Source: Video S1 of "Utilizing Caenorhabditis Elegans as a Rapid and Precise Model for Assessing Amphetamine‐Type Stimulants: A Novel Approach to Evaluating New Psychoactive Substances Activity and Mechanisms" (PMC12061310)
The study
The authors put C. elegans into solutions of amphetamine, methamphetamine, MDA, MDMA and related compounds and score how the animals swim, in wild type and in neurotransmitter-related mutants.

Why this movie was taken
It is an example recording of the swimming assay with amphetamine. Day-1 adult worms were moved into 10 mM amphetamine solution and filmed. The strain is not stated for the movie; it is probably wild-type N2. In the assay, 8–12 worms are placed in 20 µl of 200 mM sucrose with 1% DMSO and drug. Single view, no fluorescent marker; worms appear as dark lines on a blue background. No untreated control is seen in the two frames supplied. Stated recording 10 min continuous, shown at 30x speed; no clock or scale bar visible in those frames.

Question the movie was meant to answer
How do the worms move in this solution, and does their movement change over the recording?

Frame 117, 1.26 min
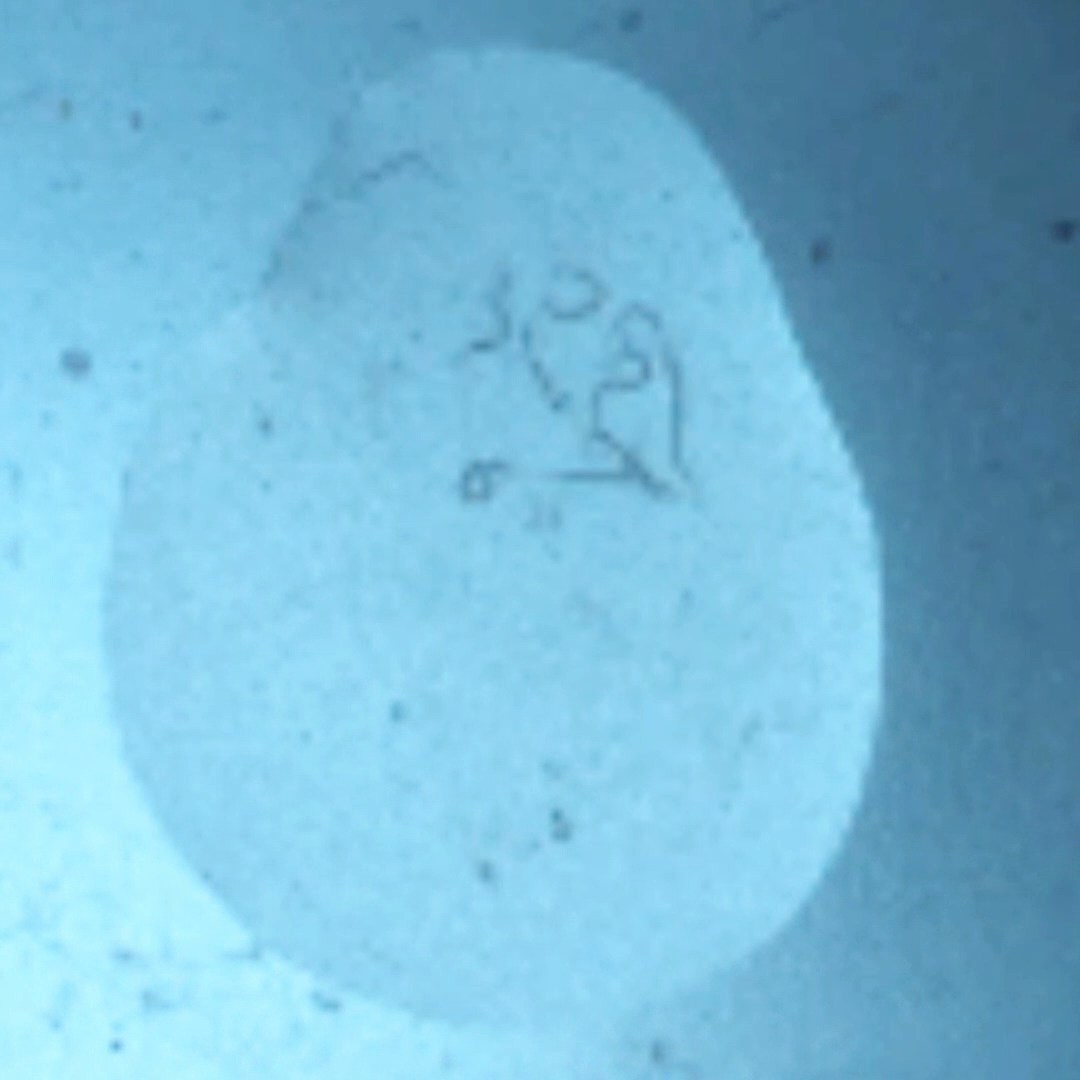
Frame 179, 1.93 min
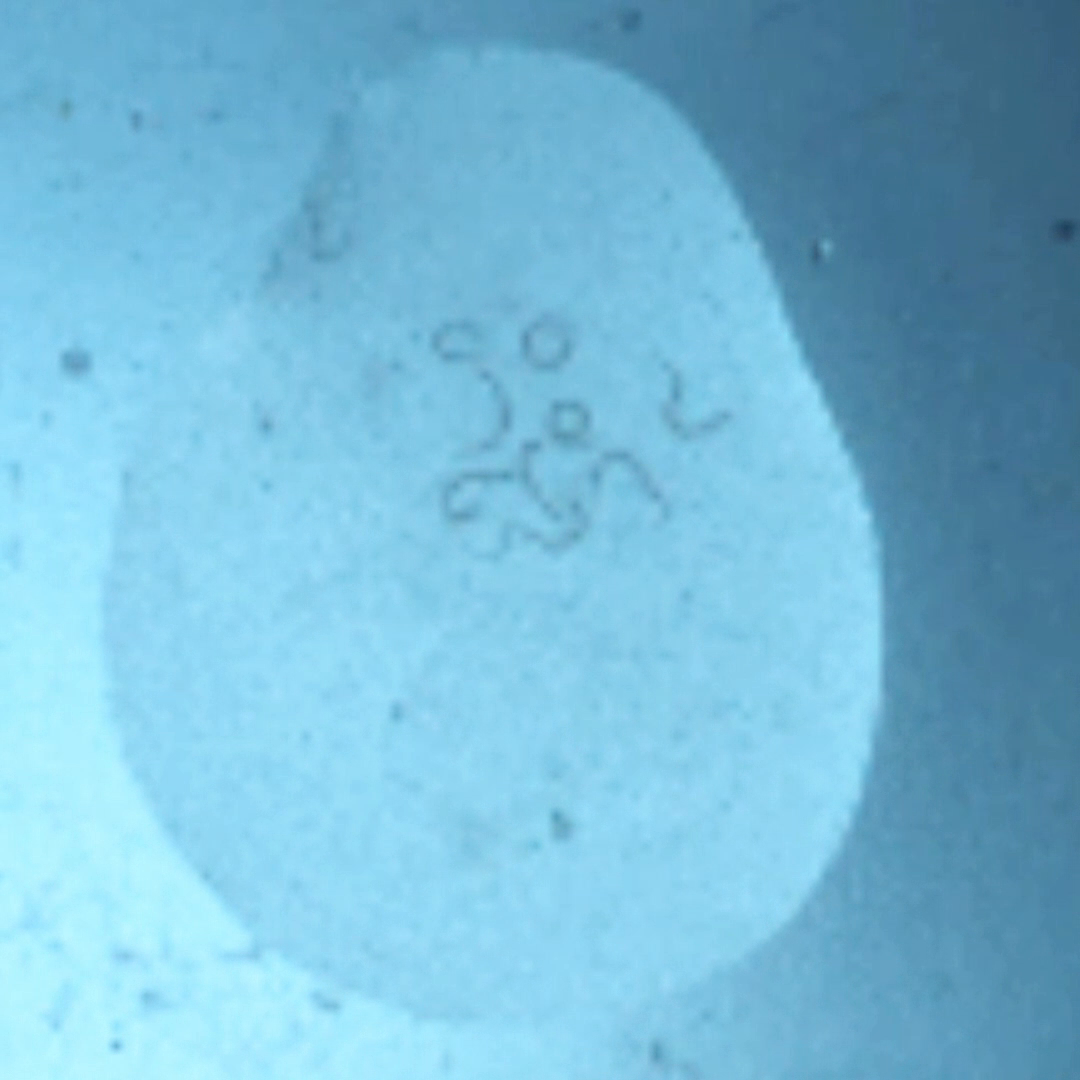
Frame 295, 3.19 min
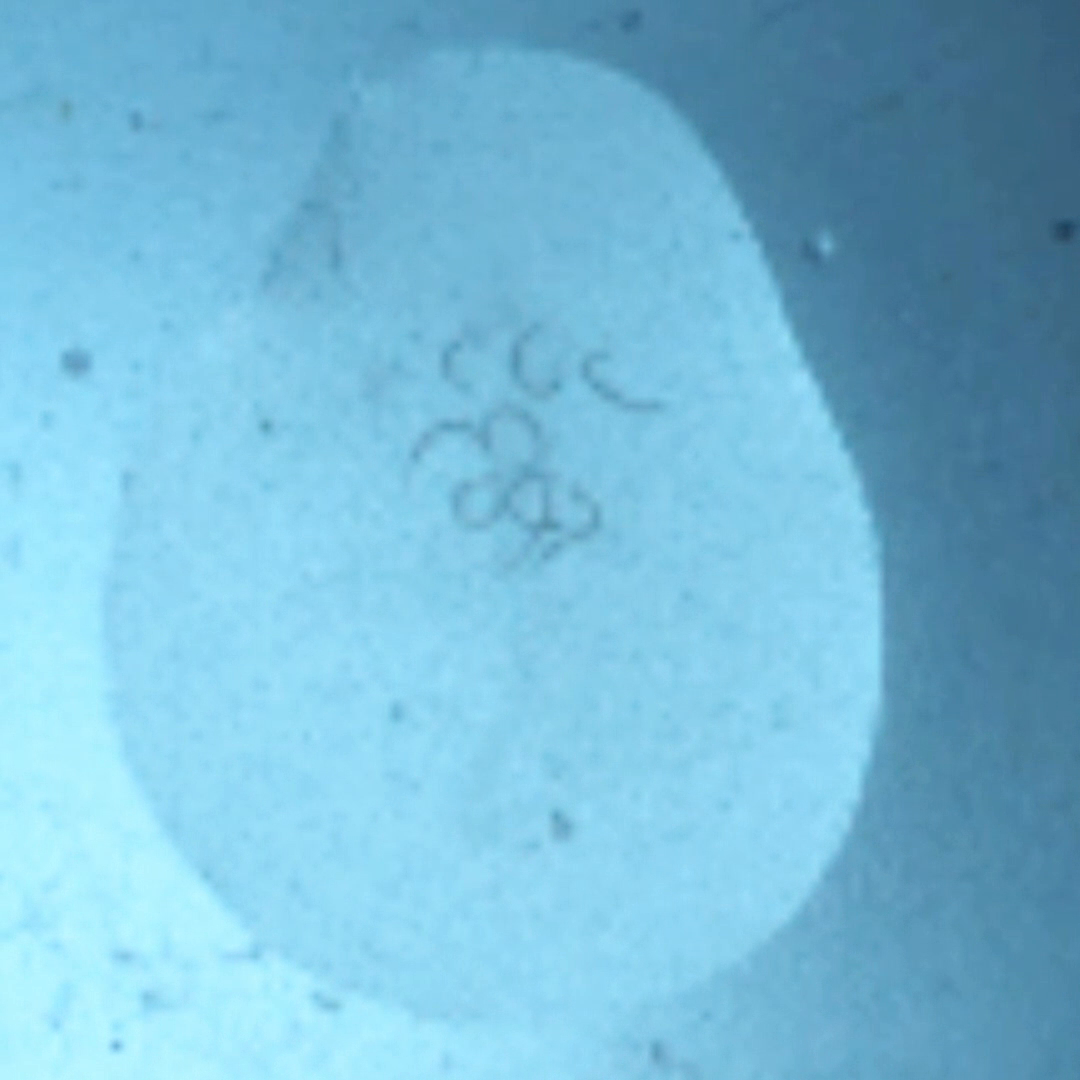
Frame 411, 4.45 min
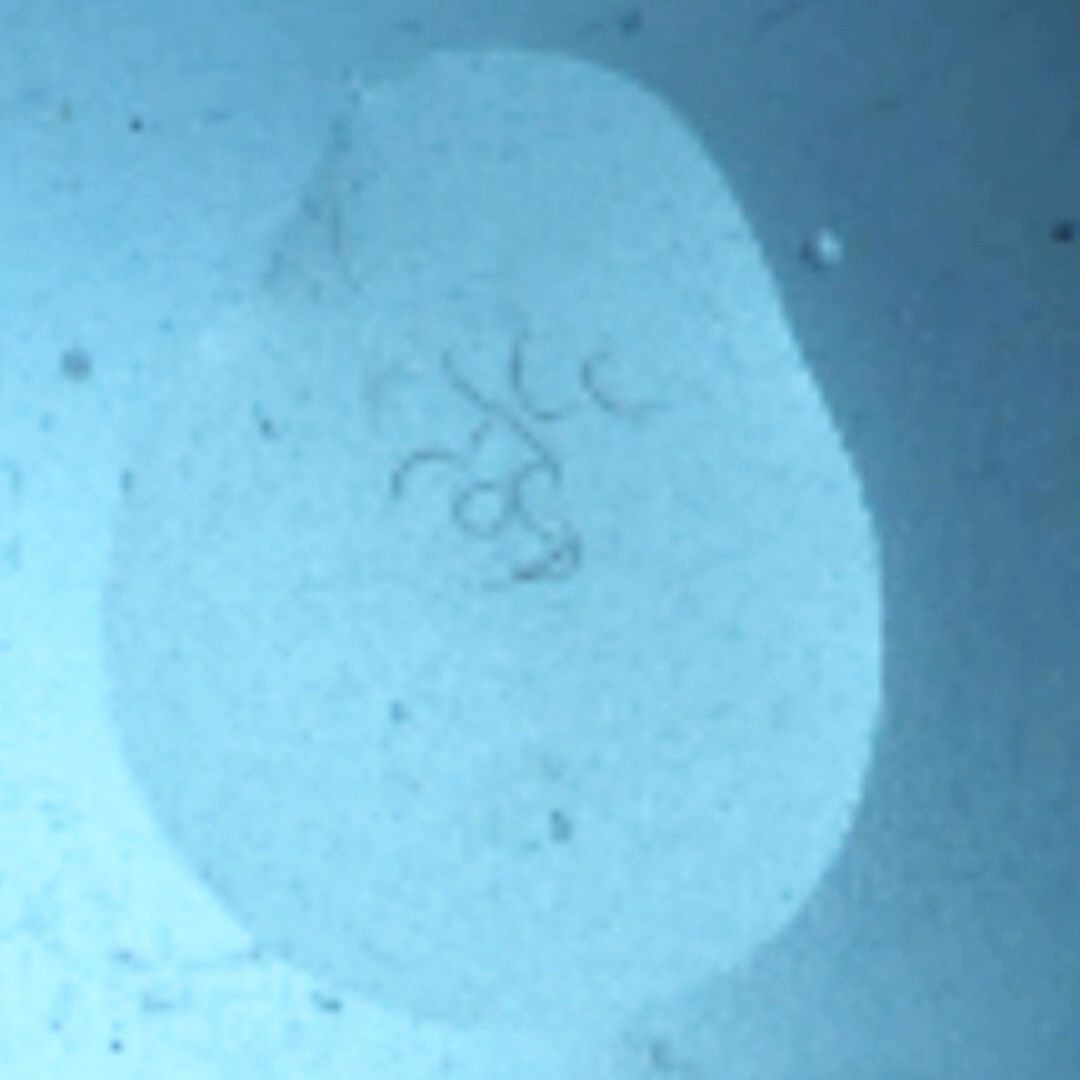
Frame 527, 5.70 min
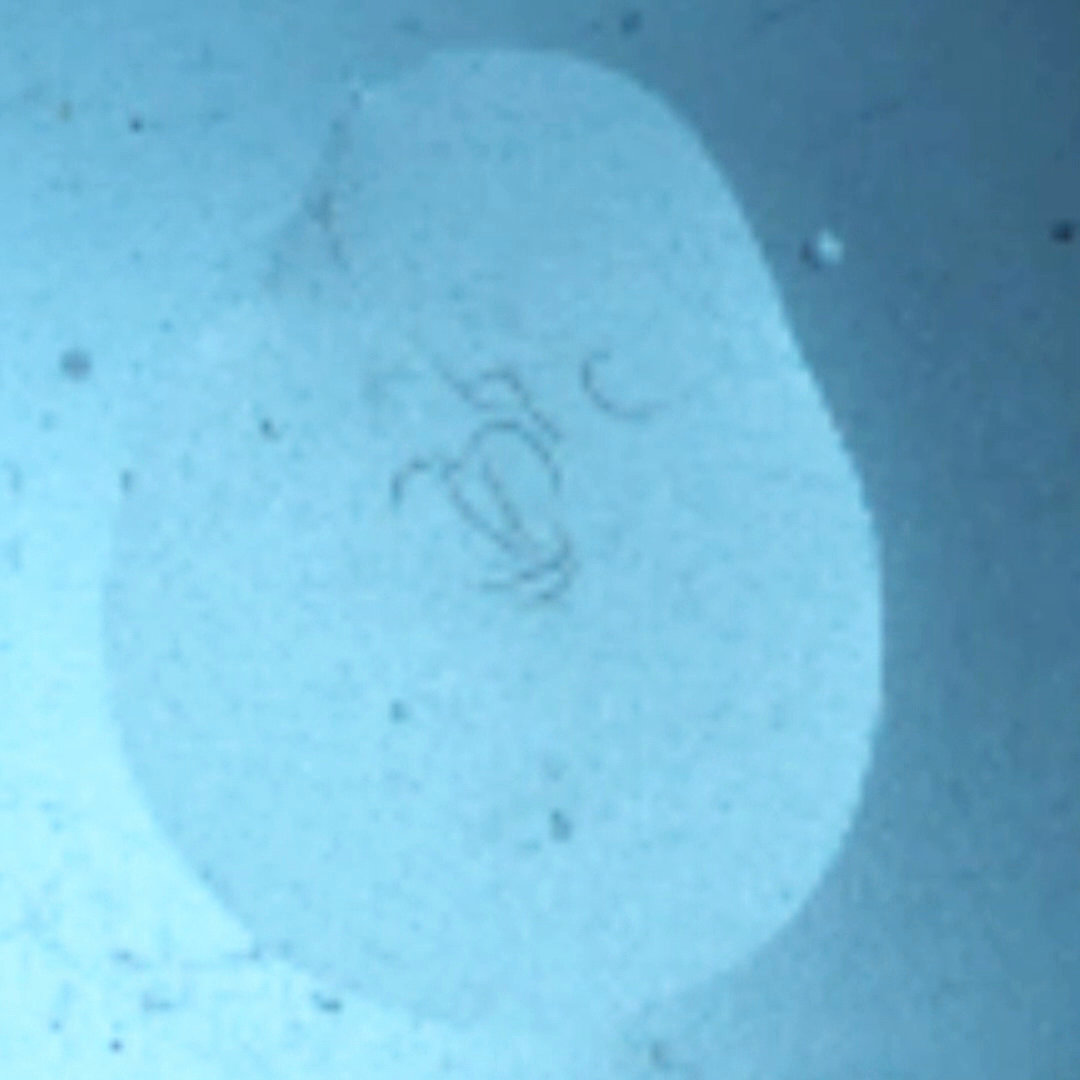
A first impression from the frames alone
Bends relax unevenly along the body: one end straightens while the other stays hooked. Seen: the uppermost ring opens into a J, with one end straight by about 3.1 min while the other keeps a hook that shrinks slowly until about 4.6 min. The rightmost worm and a lower-right worm also carry a hook at one end and a nearly straight remainder at 2.57 min. Uniform muscle relaxation would open a ring into ever wider arcs. Known: head and neck muscle have partly separate innervation, and LGC-55 is reported in neck muscle. Inference: the drug, or the failing circuit, may act differently along the head-tail axis. Head and tail cannot be told apart here.

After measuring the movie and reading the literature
Some drugged worms uncoil unevenly, one end first
In one film of worms paralysed by an amphetamine solution, one tightly curled worm opened at one end while the other end stayed hooked, and a second worm kept a hook it had made while moving; the film cannot show which end is the head.

The tests that would decide the cause are missing: head and tail cannot be told apart, there is no drug-free film, and only three amphetamine worms could be traced. What follows is limited to them.

Worms in 10 mM amphetamine slow down and lie as rings, hooks and arcs; some still move until about frame 300. The first reader noticed that some shapes open unevenly. In 2 of 3 traced worms a one-ended hook is real. The uppermost worm is a full ring until about frame 240 and a J by 275, one half turning 65 degrees and the other 129. Its hooked half then varies, tightening to 174 at frame 335 before falling to about 85-100, so it does not simply shrink slowly; after frame 425 it overlaps a neighbour. The rightmost worm was a near-even arc at frame 217 and gained its hook by moving. The hook was still traceable at frame 889, though weaker, and in some middle frames it measures as nearly even. The third worm, a left-hand arch, was near even. Simulated even arcs measured 0.02-0.04 and simulated hooks about 0.7; the two hooked worms reached about 0.6.

The likeliest reading is that each worm freezes in the posture of its last slow movements. The measurements do not show that the deepest bend lets go last: once hooked, the rightmost worm lost more turn from the hooked half (129 to 59 degrees) than from the other (34 to 24), and a methamphetamine worm did likewise (135 to 78 against 68 to 49). Only the opening ring, one worm, shows one end freed before the other. It opened while a ring close by was moving strongly, so a last weak stroke is a serious rival.

Hooks are seen in the methamphetamine, MDA and MDMA films too, often in moving worms. An automatic census gave somewhat higher asymmetry in amphetamine in two of three periods, but from repeated views of few worms.

A role for LGC-55 is untested here. It relaxes the neck under tyramine, and lgc-55 mutants are slightly slower to paralyse in METH and MDMA; neither concerns this shape. In the text, figures and captions read, the source paper scores only paralysis; Figs. 4-6 and the supplementary figure images were not opened. The nearest known result is larval sleep, where bends freeze first, are actively held and relax late. What is left is a similar kept bend in a few drugged swimming worms: modest, and of unknown cause.

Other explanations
1. Residual active bending, the last weak strokes: about 25%. For: B gained its hook while moving; A opened in the same frames as large movements of the ring below (box difference 5.3); A's hook tightened again at 305-335 (126 to 174 deg). Against: A- and B-box differences are mostly near 1.0 after about frame 300, though this measure could not resolve slow shape change.
2. Region-specific drug action along head-tail (LGC-55 neck relaxation or failing head circuit): about 10%. For: LGC-55 hyperpolarises neck muscle and tyramine relaxes the neck (PMC4562599); lgc-55 mutants are slightly slower to paralyse in METH and MDMA (Fig. 2). Against: those data are onset time, not shape, and not AMPH; ends could not be identified; one-ended hooks are not limited to AMPH.
3. Projection or focus making one end look straight or short: about 7%. For: ends fade and the faint end of B changes. Against: hand-traced length does not fall with the hook.
4. Contact with a neighbour or the glass: about 3%. For: worms cluster. Against: B lies clear of its neighbours while hooked.

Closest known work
Nearest: PMC4099128 (opened by keyword). Same: strongly bent segments freeze first, some relax slowly, a single-bend hockey-stick posture is left and actively held. Differs: natural lethargus in larvae, no drug, no swimming. Left as new: a similar kept bend seen in 2 traced AMPH worms and 1 METH worm in liquid, without proof of the same cause.
PMC4562599 (opened by keyword): tyramine and LGC-55 relax the neck before immobilisation. Same: regional relaxation by an amine. Differs: tyramine, crawling, no uncoiling.
PMC3411251 (opened by keyword): genetics of swimming-induced paralysis by thrash frequency; no curvature along the body in passages found.
PMC12061310 (source, opened): scores paralysis only in what was read.
PMC13368920 (opened by keyword): drug review; nothing on this posture in passages found.
PMC6010301 (abstract only): head steering by SMDD and TRP channels.
PMC7263014 (swimming paralysis protocol): not openable.

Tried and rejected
Head-tail identity by darkness along the midline: A's hooked end is fainter, B's faint end changes with time. In the METH worm the non-hooked end is fainter (222 versus 300); illumination and focus not controlled, so no end is named.
Automatic census of C/J traces by thirds of each file, median index: AMPH 0.40, 0.29, 0.45; MDA 0.27, 0.24, 0.24; METH 0.31, 0.44, 0.27; MDMA 0.30, 0.27, 0.14. AMPH is higher in two of three thirds, which leans against my view that the drug does not matter; but these are repeated views of few worms, rings and overlaps are dropped and noise is included, so no drug difference is claimed either way.
Per-box frame differences could not separate slow shape change from noise after about frame 300.
METH index fluctuated between about 0.13 and 0.41, so no steady trend in asymmetry is claimed.

